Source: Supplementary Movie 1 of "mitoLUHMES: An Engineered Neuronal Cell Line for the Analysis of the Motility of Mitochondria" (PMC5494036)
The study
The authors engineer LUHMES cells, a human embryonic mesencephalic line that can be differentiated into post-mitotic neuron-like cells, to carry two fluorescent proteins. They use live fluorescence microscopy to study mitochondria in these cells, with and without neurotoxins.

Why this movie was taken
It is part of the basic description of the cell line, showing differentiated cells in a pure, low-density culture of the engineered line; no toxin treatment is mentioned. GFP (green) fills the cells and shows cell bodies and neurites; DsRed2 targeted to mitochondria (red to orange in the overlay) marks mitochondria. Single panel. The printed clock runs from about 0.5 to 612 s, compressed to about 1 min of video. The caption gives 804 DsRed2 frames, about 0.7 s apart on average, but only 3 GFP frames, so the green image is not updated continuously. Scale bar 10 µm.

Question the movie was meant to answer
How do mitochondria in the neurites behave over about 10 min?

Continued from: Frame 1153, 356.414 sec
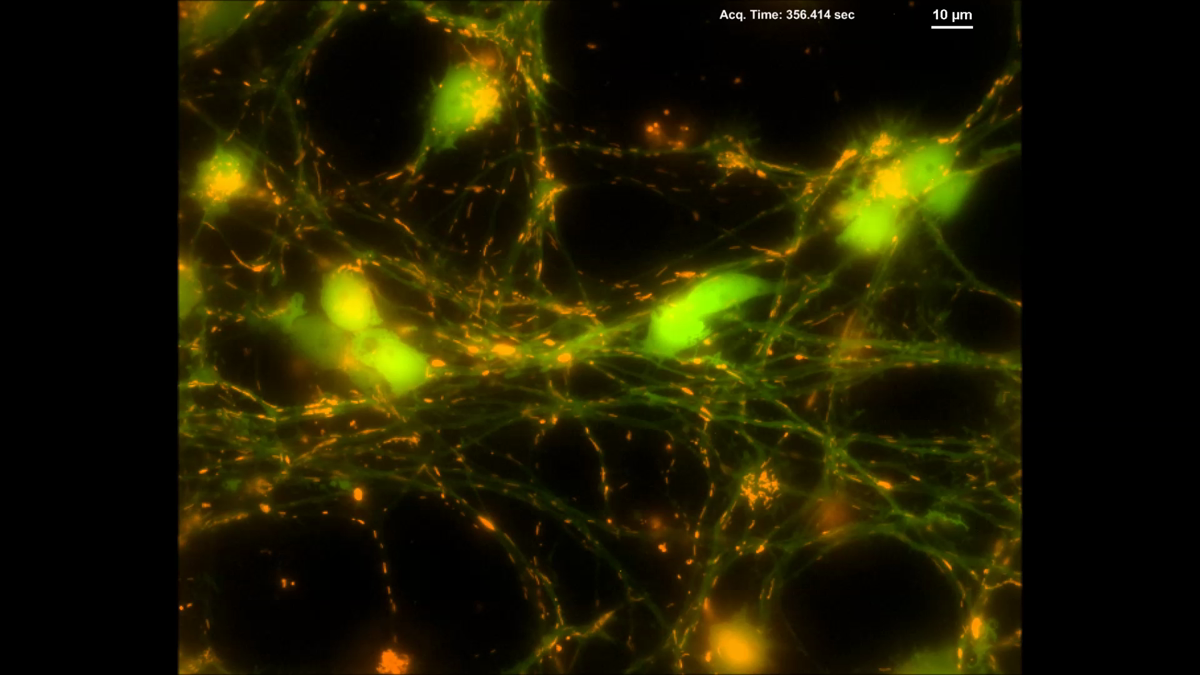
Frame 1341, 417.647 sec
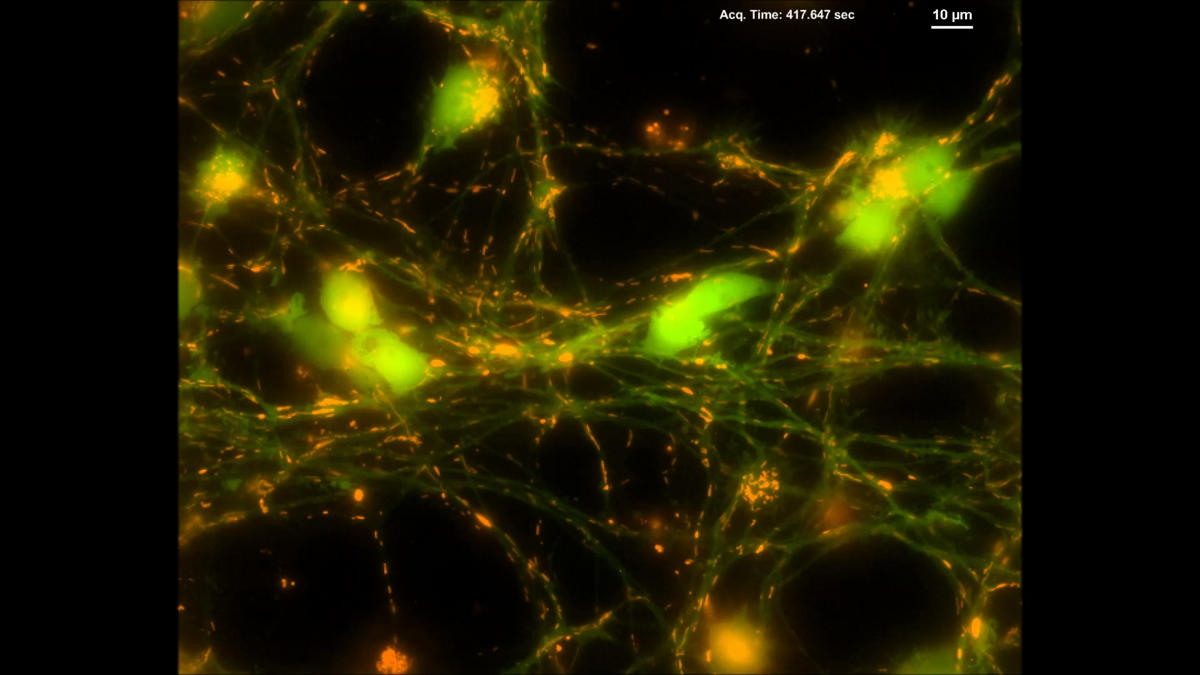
The long mitochondrion completes its run, leaving the diffuse mass and reaching the edge of the multi-soma clump by about 369-377 s. The mass is compact again once it has gone. That makes two long organelles delivered along this process toward the clump, both over more than 70 µm.

Beside the paired somata, the rod that left the curved profile moves farther off along the process by 395-411 s. The remainder shortens in steps to a compact cluster of short, differently tilted pieces by 418 s. The assembly has come apart, by separation of aligned mitochondria or by fission, which cannot be told apart here.

In the fan below the upper soma, long upright rods stand out at about 377-396 s and are mostly gone by 418 s, as expected of traffic passing through. Beneath the lower paired soma, a thin oblique profile 10 µm or more long becomes clearer across the bundle, either one stretched mitochondrion or several in file. The cluster in the frilly expansion left of the multi-soma clump also draws out along its process, probably hauled along microtubules.

The large tract bodies remain docked after almost seven minutes, while about three in ten of all units have changed place in the past minute.

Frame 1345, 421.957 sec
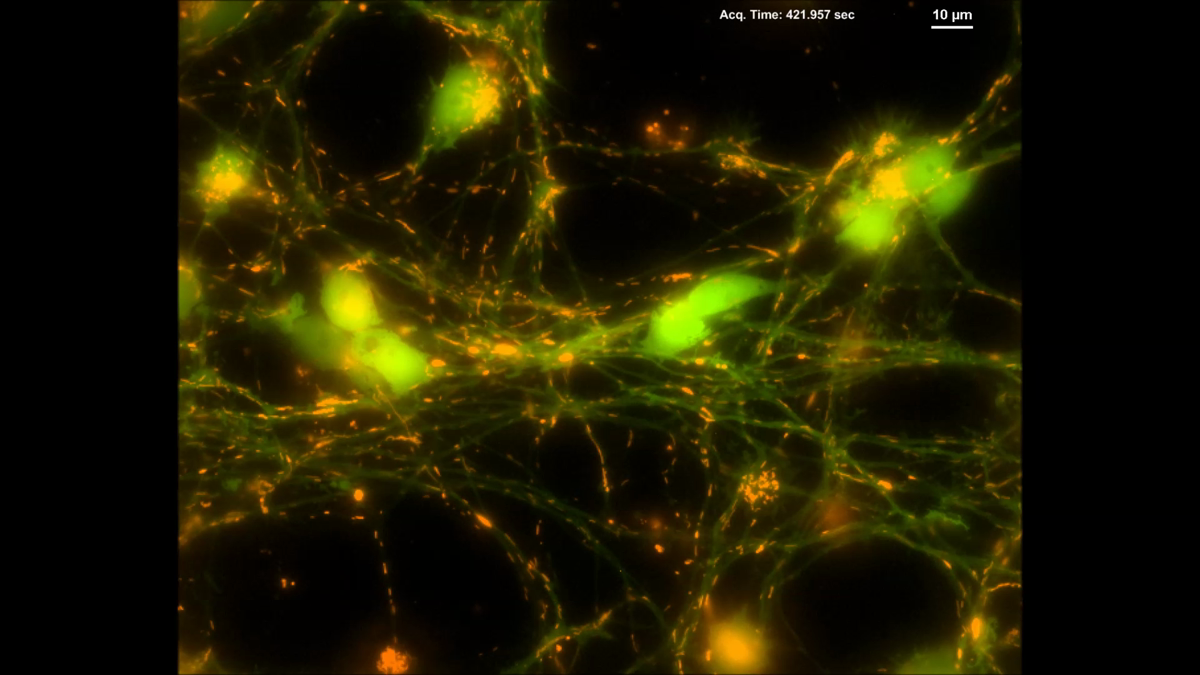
The neurons have remodelled their margins while the network and most mitochondria stay in place. GFP is renewed here, so the change has built up over about 65 s, since 356 s, not over these 4 s. The elongated soma keeps its length and area, so its extension has paused. Frilly margins differ, with one changing shape on the process beyond the taper and another on the tract below. Actin-driven protrusion and retraction would explain this, but actin is not labelled.

The major bundles and crossings keep their layout to within about 0.1 µm, so wholesale neurite movement cannot explain the mitochondrial redistribution of the past minute, although bending of the faintest processes still could.

Above the soma, one small rod slides roughly 2 µm along its process toward the multi-soma clump, while rods ahead of it barely shift. That fits a short motor-driven step past docked or paused neighbours. About 94% of mitochondria hold their places, the large tract bodies among them.

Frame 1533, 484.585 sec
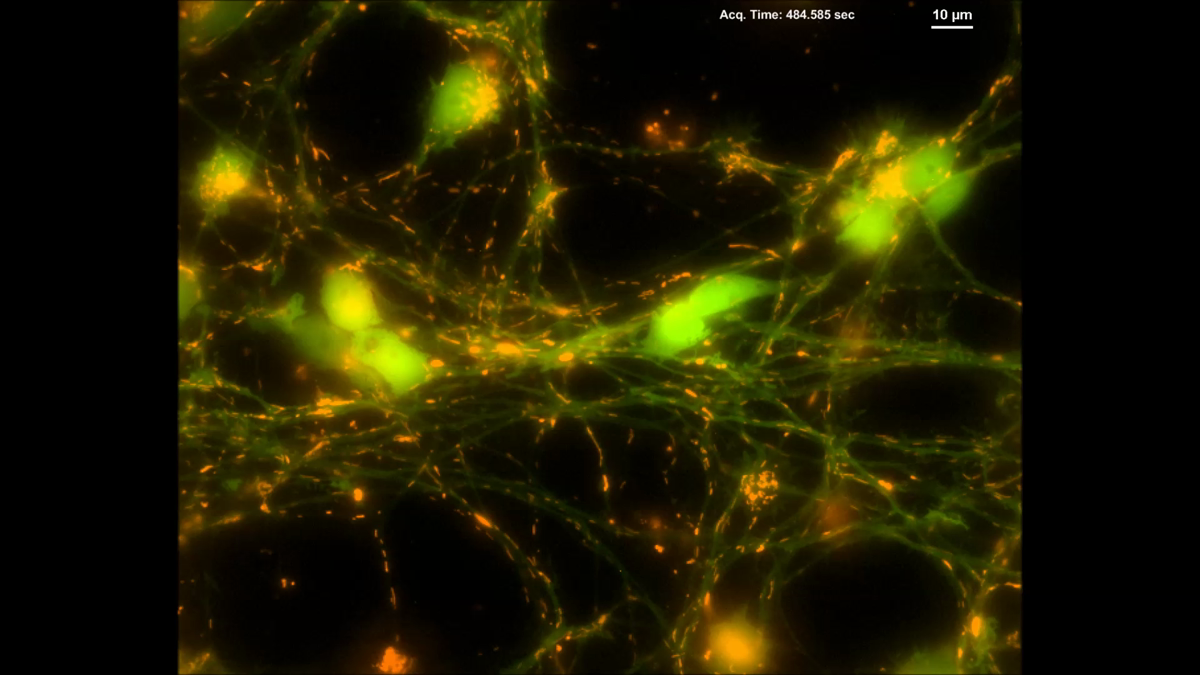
The neurites are still delivering small mitochondria to particular stretches while the anchored ones stay put. On the process between the left-hand soma and the upper soma, a bright rod slides in from about 436 s and by 450 s lies beside a shorter one already resting there. Both are still there at 485 s, spread into a V. This looks like a motor-driven run that ended in docking or a pause next to a resident. A long, thin mitochondrion also takes shape above the elongated soma's taper as rods on that process slide up and line end to end by about 440-450 s.

Two further, shorter mitochondria set off along the process that crosses the tract toward the clump, at about 442 and 457 s, and are well on their way by 485 s. The traffic there keeps its direction.

Beneath the lower paired soma, the oblique profile has faded to shorter pieces, which favours several mitochondria in file over one stretched organelle. The drawn-out cluster in the frilly expansion is more compact and splayed again, so its extension was at least partly reversible.

The compact cluster beside the paired somata persists, and the large tract bodies have held position for eight minutes. GFP is renewed at 485 s and shows the main bundles and the elongated soma's length essentially unchanged.

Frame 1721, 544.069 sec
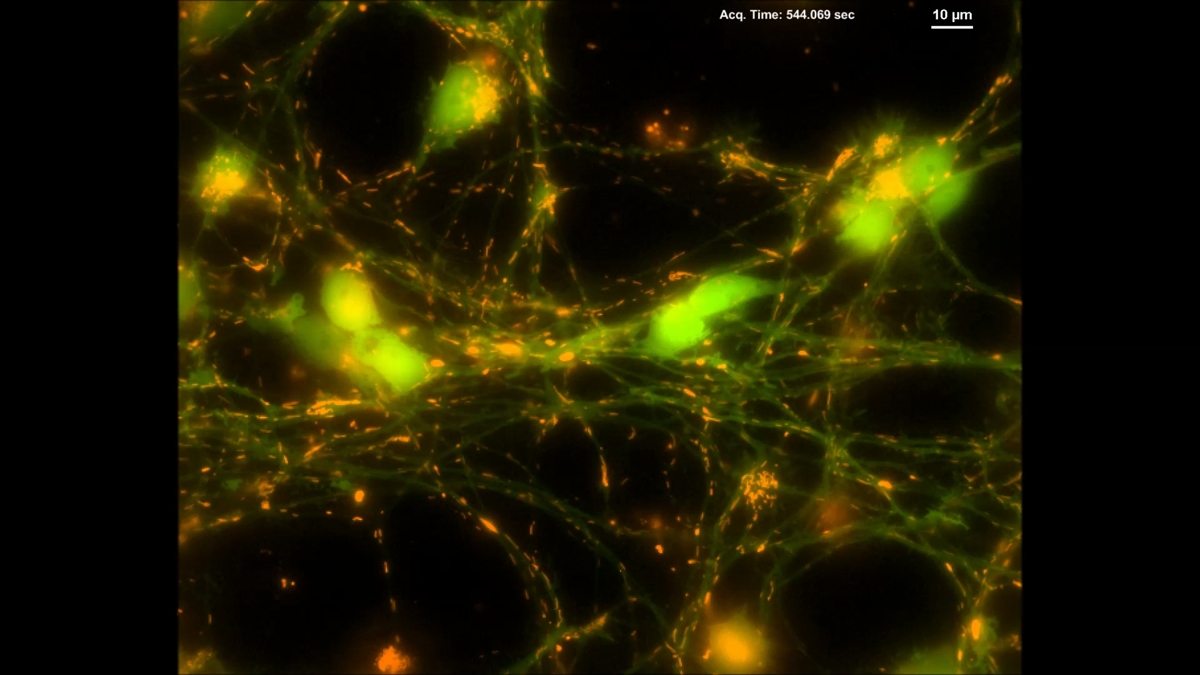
The neurites keep trading small mitochondria past anchored ones. The two mitochondria that set off along the crossing process reach the edge of the multi-soma clump at about 511 and 525 s, moving at about 1.1 µm/s, and others follow part of the way. Every bright, long run resolved on that process so far has gone toward the clump, although a few fainter, shorter movements go the other way.

Above the elongated soma's taper, the long, thin mitochondrion parts into two rods by about 500-505 s. The rear one then slides back along the process, about 8 µm by 544 s, roughly 0.2 µm/s. The long form was probably rods in contact, though fission would look the same.

Of the pair between the left-hand and upper somata, one member leaves at about 520-525 s and runs several micrometres along its process. The other, the earlier arrival, stays, so its run has become a pause of about 90 s.

Beneath the lower paired soma, a bright mitochondrial cluster in the bundle loosens from about 495 s into several long rods lying side by side, probably by sliding along neighbouring microtubules. The large tract bodies have held for nine minutes. The brightness of the resolved mitochondria is essentially unchanged, so bleaching does not explain the rearrangements.

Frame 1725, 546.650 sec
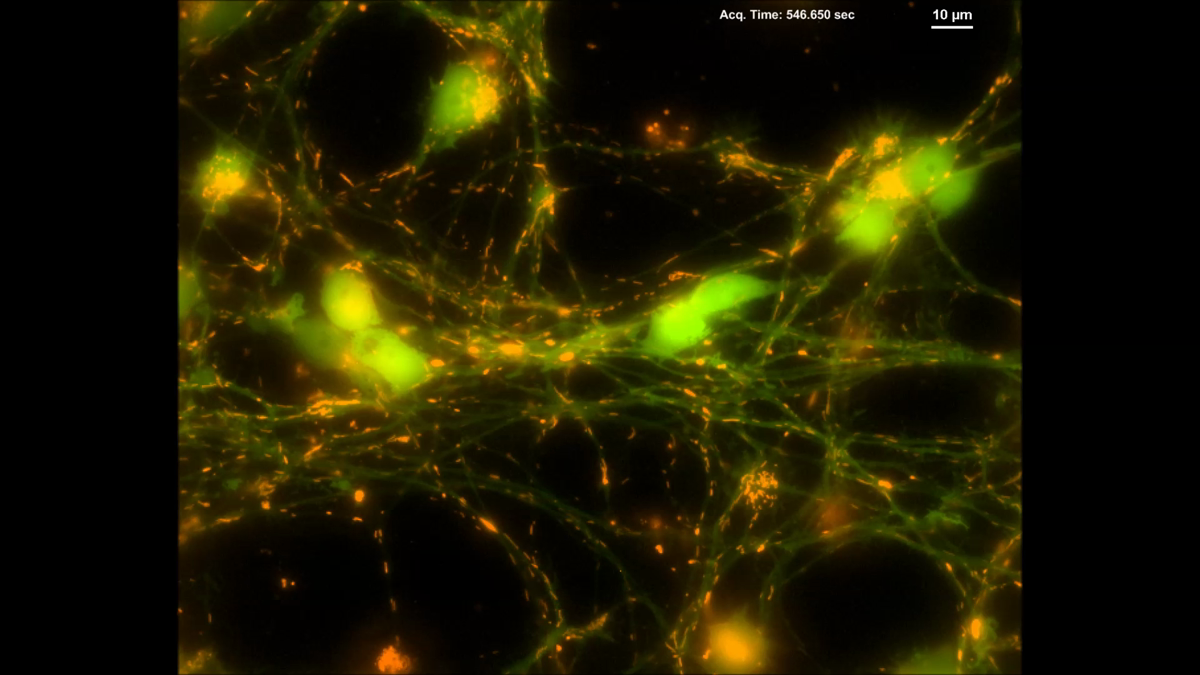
The neurons keep about 92% of their mitochondria in place over these 2.6 s, while their thin cell margins look remodelled. GFP is renewed here, so the changes have built up since about 485 s. Frills along the tract beneath the elongated soma and on the processes below the multi-soma clump have changed shape. Part of the soma's lower edge seems drawn in, and its taper has advanced about 0.8 µm after a pause of several minutes. The clump's outer lobe has also shifted outward by about a micrometre while its inner side recedes, so the lobe is moving rather than swelling. Actin-driven protrusion and retraction, and tension along the attached processes, would explain these changes, but neither is measured.

The main bundles and crossings keep their layout to within about 0.1 µm. The compact, bent mitochondrion behind the taper and the large tract bodies hold position, as docked or paused organelles should. Below the frilly tract, one rod looks longer and more distinct along its process. It may have slid or come into focus, but this interval cannot show a sustained run.

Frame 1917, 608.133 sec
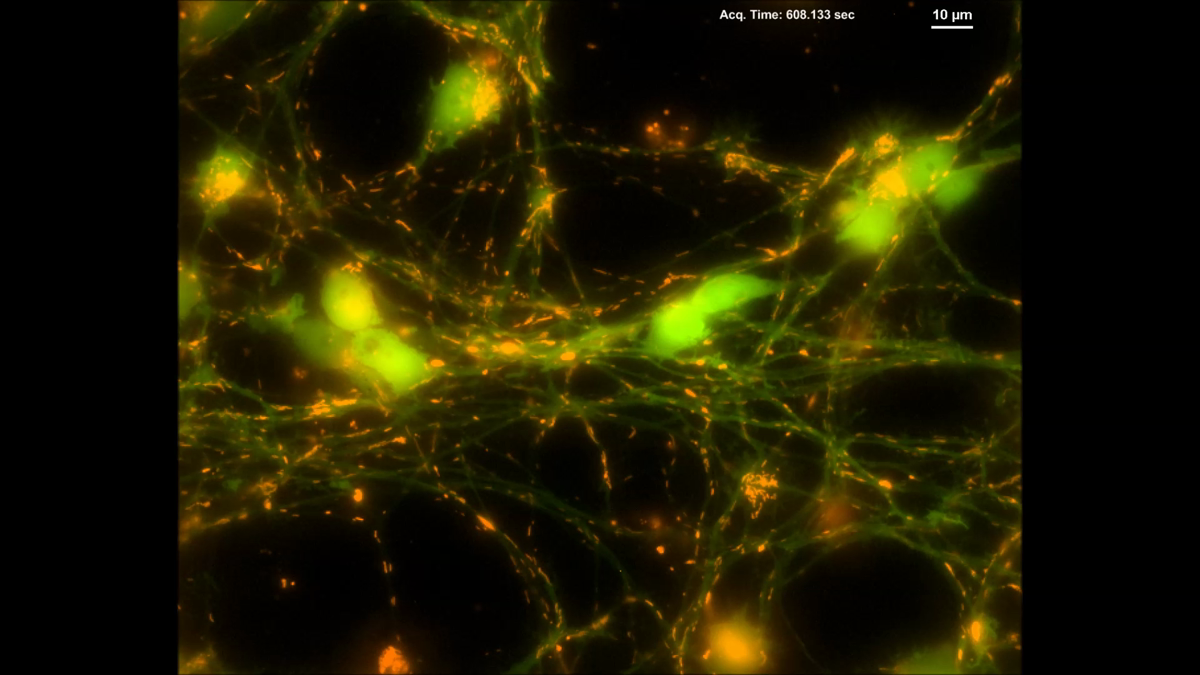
The neurites finish the ten minutes still circulating small mitochondria. On the curved process above the elongated soma's taper, separate rods now form a longer file bending toward the multi-soma clump. In the bundle beneath the lower paired soma, the side-by-side rods separate by about 560 s into two clusters that stay apart to 608 s. Motors probably slid separate organelles past each other, which weakens the case for a fused body there, though overlap still hides their ends. On the process that crosses the tract, one more mitochondrion is running toward the clump from about 595 s.

The large tract bodies have kept their places for the whole recording, and the perinuclear masses persist, so docking of these outlasts ten minutes. Most small units have not stayed: about a third change place in each minute. Yet the number of resolved units is nearly constant, no stretch is visibly emptied, and lengths show no general swelling or fragmentation, as expected of untreated cells. Exchange is therefore balanced.

GFP is renewed at 608 s. The elongated soma's taper is now almost 4 µm beyond its starting point while its opposite end has drawn in by about 1.3 µm, and the clump's outer lobe has moved out by up to another 3 µm in places. Slow somal translocation is possible.

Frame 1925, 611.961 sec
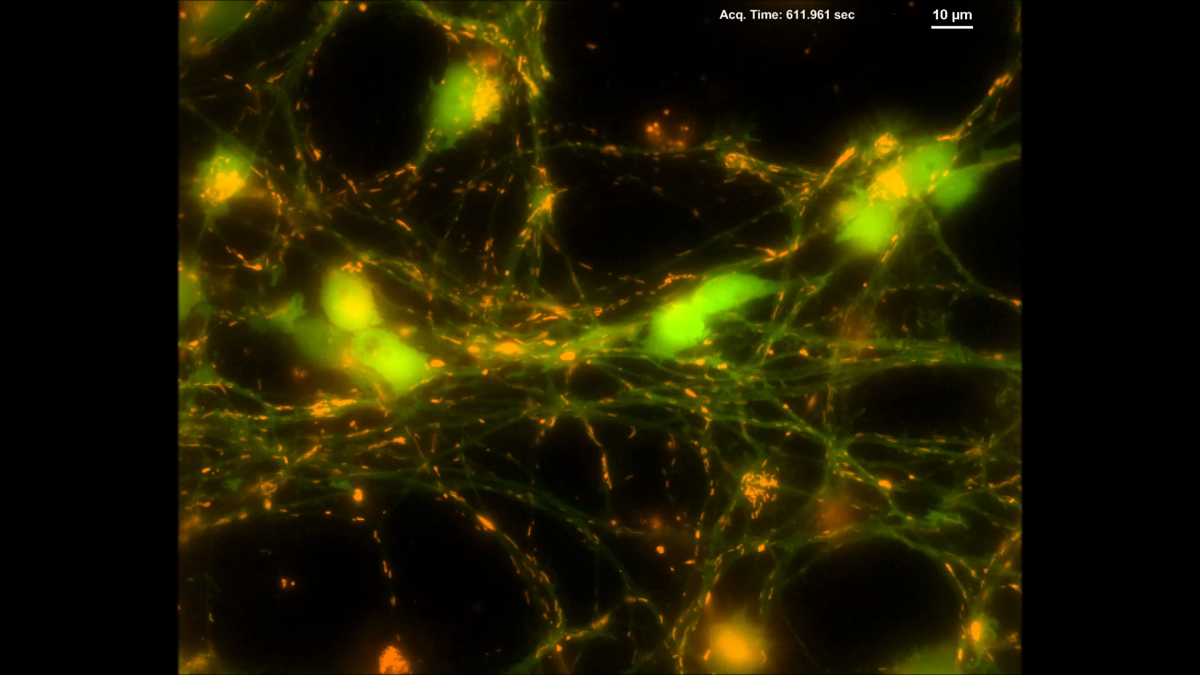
A few mitochondria are running through a field that otherwise stands still. On a thin process between the elongated soma and the fan of neurites below the upper soma, a small rod slides steadily toward the fan, covering about 3.9 µm in 3.8 s. Another, on the process that crosses the tract, runs about 4 µm toward the multi-soma clump in the same time. Both move at about 1 µm/s in one direction with no visible pause, as expected of motor-driven transport along microtubules and close to the earlier long runs. GFP is too faint along the first process to trace it to a parent cell, so kinesin and dynein cannot be told apart.

About 93% of resolved mitochondria, including the large tract bodies and many rods near the runners, hold position over these 4 s. The runners are therefore moving on their own rather than with a drifting field. The network ends as it began: still for the most part at any instant, with a small, fast mobile fraction that turns over much of the population in minutes.

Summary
At any instant these differentiated LUHMES neurons keep most of their mitochondria still, but a small running fraction reshuffles much of the population within minutes. About 93% of resolved units outside the somata typically hold their places over 4 s, about two-thirds over a minute, and about 30% over the whole 612 s. Large bodies in the central tract and the perinuclear masses hold throughout. The clearest runs follow one process that crosses the tract toward the multi-soma clump: mitochondria about 10 µm long travel more than 70 µm at 1.2 µm/s at about 130-208 s and again at 305-377 s. Two shorter ones follow at 442-525 s. Such speeds are far too fast for diffusion and match kinesin-bound TRAK2 complexes, about 1 µm/s in vitro [PMC8319186], though dynein remains possible. Elsewhere, short rods shuttle back and forth, as in the thin process below the tract, where a rod comes down at 211-217 s and backs out by 231 s. Groups also join and part: the curved profile beside the paired somata reaches about 12 µm at 343 s, then loses its outer part as a separate rod by 352 s. GFP, renewed about once a minute, shows the main bundles fixed to within about 0.2 µm, while frilly margins and two somata change shape.

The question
The movie answers this largely. Most mitochondria in the neurites are stationary at any moment, a few per cent run at about 1 µm/s, and others slide slowly, pause or reverse. Occupied places turn over by about a third each minute, although the number of resolved units stays nearly constant, so exchange is balanced. These fractions count places still occupied: a replaced mitochondrion looks docked, and one that only changes shape may look lost. The 140-176 s run shows sustained directed movement; the tract bodies at 0.466, 230.664 and 611.961 s show lasting docking; the rod arriving by 450 s and remaining at 544 s shows a run ending in a pause. Anterograde or retrograde direction and fusion or fission remain unresolved here, because parent somata are unknown and bundles overlap. In the authors' own single-neurite movies of this line, fission and fusion are reported, and a retrograde mitochondrion is labelled as reaching 0.9-1 µm/s between pauses, averaging about 0.42 µm/s.

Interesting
Traffic on the process crossing the tract is biased. At least four conspicuous runs go toward the multi-soma clump, while opposite movements are few and faint. This could be a single axon sending mitochondria out, or one returning them to a soma in the clump. I am confident of the bias on this path, not of its polarity. Labelled microtubule plus ends or sparse GFP labelling of one cell would settle it, and kinesin or dynein inhibition would test the motor.

Somata change shape and perhaps place. The elongated soma's taper advances almost 4 µm while its other end draws in by about 1.3 µm at constant area, and one lobe of the multi-soma clump shifts outward by about 3-5 µm, mostly after 235 s. This could be slow somal translocation or tension from neurites. I am sure of the displacement, not its cause. Nuclear and actin labels, with myosin II inhibition or cutting the attached process, would test it.

The largest tract bodies never visibly run, although 10 µm mitochondria elsewhere do, so length alone does not prevent transport. They may be anchored at varicosities, or be clusters or swollen organelles. Their persistence is clear; their identity is not. Super-resolution or electron microscopy, syntaphilin knockdown and a membrane-potential dye would help.

